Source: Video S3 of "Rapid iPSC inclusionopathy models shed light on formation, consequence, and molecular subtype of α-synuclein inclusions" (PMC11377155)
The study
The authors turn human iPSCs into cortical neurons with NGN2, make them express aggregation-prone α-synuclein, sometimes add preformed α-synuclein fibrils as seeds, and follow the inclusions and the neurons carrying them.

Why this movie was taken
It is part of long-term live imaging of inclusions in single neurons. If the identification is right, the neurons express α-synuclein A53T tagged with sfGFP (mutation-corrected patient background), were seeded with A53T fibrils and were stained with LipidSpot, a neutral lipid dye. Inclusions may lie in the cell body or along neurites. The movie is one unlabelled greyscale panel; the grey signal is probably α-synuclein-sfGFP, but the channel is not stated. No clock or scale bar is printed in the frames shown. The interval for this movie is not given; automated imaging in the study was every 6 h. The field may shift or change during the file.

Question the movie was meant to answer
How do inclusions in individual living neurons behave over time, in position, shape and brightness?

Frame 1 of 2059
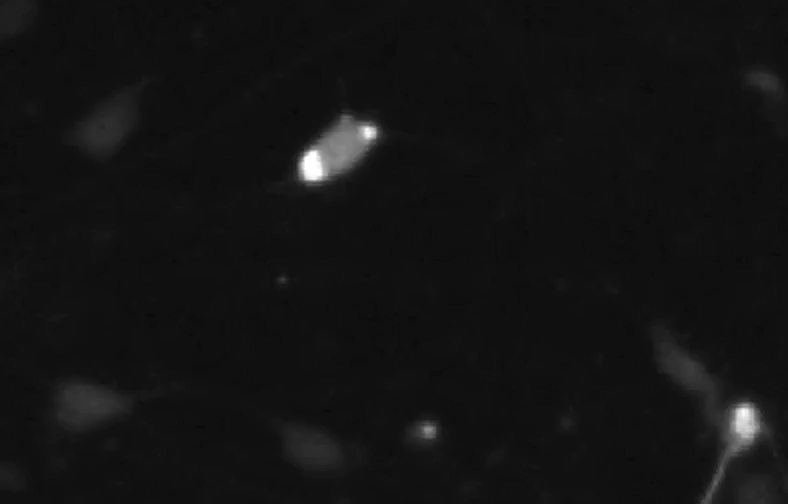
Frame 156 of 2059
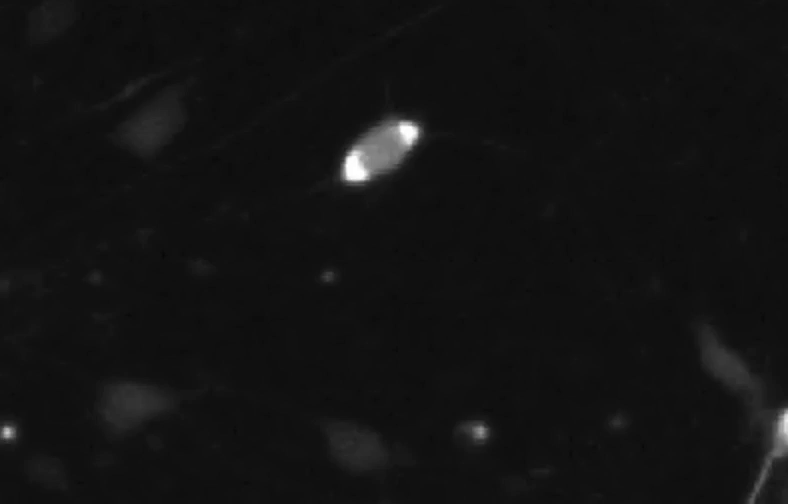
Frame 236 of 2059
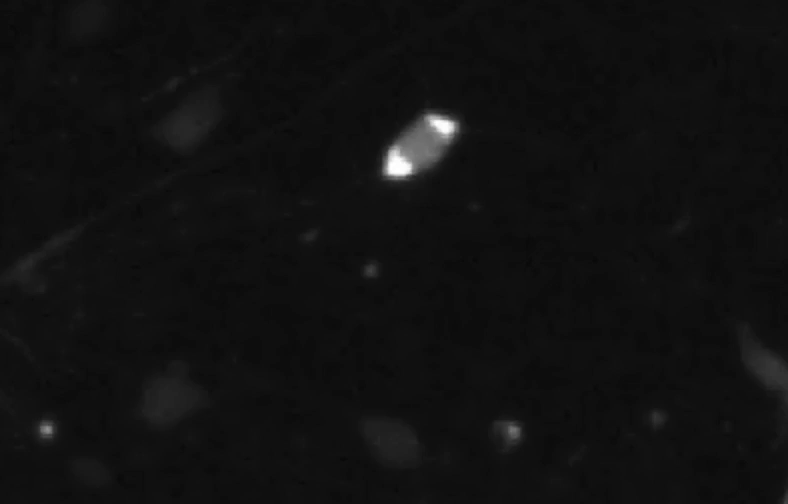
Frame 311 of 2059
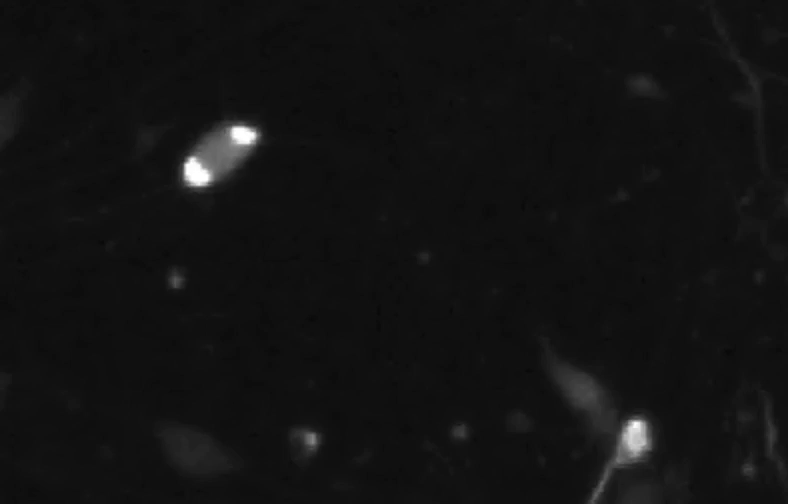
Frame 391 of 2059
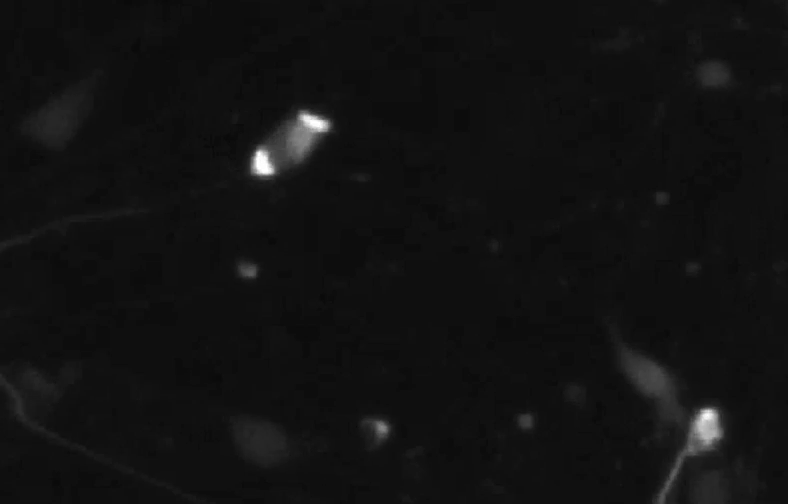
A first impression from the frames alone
A tiny dot grows into a round α-synuclein body, plateaus, then fades without shrinking. Seen: a faint dot at frame 1 becomes steadily larger and brighter through about frames 476–700, holds, then loses most of its signal from about 1286 to 2046 at nearly constant diameter. It drifts slightly relative to the big neuron early and is fixed later. The notes used it only as a brightness reference. Defocus explains neither phase well: growth came with brightening, and fading came without widening. Inference: it could be a swelling on an unseen neurite, a cell remnant settling into view, or an engulfed body whose tag is later degraded or quenched. If it is an inclusion, this is a full rise and fall in one object.

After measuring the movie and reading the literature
Round synuclein body swells, then fades without shrinking
In one neuron culture movie, a single isolated round body carrying presumed α-synuclein signal grew from a dot and later lost roughly 86-92% of its light at almost unchanged size while nearby structures stayed much brighter; what the body is, and why it fades, is untested.

What is missing comes first. This is one object in one movie, with one channel, no z-stack, no membrane, lipid or acidity signal at the spot, and an uncertain clock. So the identity of the body and the cause of its fade are untested.

What is seen is solid. About 50 separate images lie behind the 2059 frames, and a small dot away from any visible cell body can be followed through all of them. Over the first 16 images it grows from about 8 to 19 pixels across and gains about twelvefold in light. A nearby diffuse soma dims slightly over the same time, so this is not a change of gain. It then keeps its size. From about frame 1325-1405 it fades steadily. Compared with three nearby structures, 15-19% of its frame-1285 light is left at frame 1889, and 8-14% at the end. Its width does not change until the last three, noisiest images.

Focus alone does not explain this: blurring its brightest image until the peak drops fivefold doubles its width, whereas the real body does not widen.

Three parts of my first reading did not survive checking. Whether brightness truly holds in the middle depends on the reference (a 12% or a 46% fall). Growth at constant density is not shown, because the exponent moves between 2 and 5 with blur and display assumptions. A strict exponential is not shown either, since display linearity is unknown. The raw eighteenfold loss also includes general dimming at the end.

The most likely reading, about 40%, is a neurite swelling or severed fragment that filled and was later emptied, degraded or quenched. A cell remnant is nearly as likely, about 35%; a dying neuron in the paper's supplement dims within a few images, but debris is abundant in this field. A dissolving aggregate is less likely because nothing shrinks, yet it is not excluded.

Of 4 other isolated bodies in the field, none repeats the full course: two fade, one rises, one cannot be tracked. The three other movies cannot test it.

The paper does not mention the body. Figure 5B shows the same neuron, but by my estimate its insets cover this spot; Figures 4 and 6 and Supplementary Figures 5-7 do not show it. The nearest known result is uniform disappearance of axonal spheroids in culture (PMC11581001), which is much faster. What remains new is only a slow course with α-synuclein cargo in a single object. The original phase and LipidSpot channels of this field would be the cheapest next check.

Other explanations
1. Remnant of a dying cell or apoptotic fragment, settling or engulfed: about 35%. For: phase overlay of Fig 5B shows much debris; an example dying neuron in Supp Fig 6B rounds and dims; a cup-shaped body here dims too. Against: that one dims in about 2-3 images, and a remnant should not first gain about 12-fold in light over 16 images, unless it is collecting or settling material.
2. Aggregate or inclusion in an unseen host that grows and then dissolves or is quenched: about 12%. For: growth; lipid-rich inclusions in this model can dissipate under drug within an hour (Fig 5A, Supp Fig 5F). Against: no host soma seen; no shrinkage. No lipid reading at this spot, so not excluded.
3. Exopher-like extruded vesicle: about 8%. For: micron-scale, isolated, later loses signal. Against: no donor or budding seen; worm exophers break into small vesicles.
4. Focus, bleaching or display change as the sole cause: about 5%. Against: blur simulation doubles width for a 5-fold loss, the body does not widen; references persist. For a part: references dim after frame 1809 and gain jumps near frame 925, so part of the raw curve is display. No z-stack exists, so rising into focus during growth is excluded only by the increase in size with light.
5. Acid quenching of sfGFP: a mechanism compatible with the main reading and rival 1; not separable here.

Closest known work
PMC11581001 (opened) is the nearest: axonal spheroids shrink, break down or disappear uniformly; about 95% disappear uniformly in culture. Same: round swelling whose signal goes without change of form. Differs: injured axons, median lifetime 20 min in vivo, calcium reporter and DsRed, no α-synuclein. Left as new: only the slow course and the α-synuclein cargo, in one object.
PMC7508847 (opened): spheroids on injured sympathetic axons grow and rupture within hours. Same: growth then loss. Differs: time scale, cargo.
PMC10023159 (opened): worm exophers are engulfed, fragmented and degraded. Differs: fragmentation is not seen here.
PMC9736441 (opened): mouse neurons with Syn-GFP inclusions have a half-life of about 6 months. PMC2868057 (opened): Syn-GFP cell bodies stable over weeks. The passages read describe no isolated body of this kind.
PMC11377155 (source, opened).
PMC9953613 (not opened, title and opening only): oligodendrocytes prune axons with α-synuclein aggregates; a lead only.

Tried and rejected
Constant-density growth: dropped, exponent ranges 2.0-5.0 with blur correction and gamma. Flat plateau: dropped as a claim, x0.54 to x0.88 by reference. Single exponential: dropped as a law, depends on unknown gamma. References within a fifth to 1809: mostly holds (soma -13%, neurite -22%, branch -7%), but by 2049 they are down 33%, 60% and 42% from frame 1285, so the raw 18-fold loss is overstated and becomes 7- to 12-fold. Focus as sole cause of the fade: rejected by blur simulation. Saturation: rejected. Object swap at field jumps (frames 313, 957): rejected, relative position continuous. Other bodies: lower-left fades with half-time 8.5 steps at 10-13 px; cup-shaped body 4.4 steps but its shape and size measurement are unstable; small body rises with little change of diameter (13.4 to about 14.5 px), unlike the main one; fourth body untrackable. These bodies were not reference-corrected. Lipid or phase identity from Fig 5B: not possible.

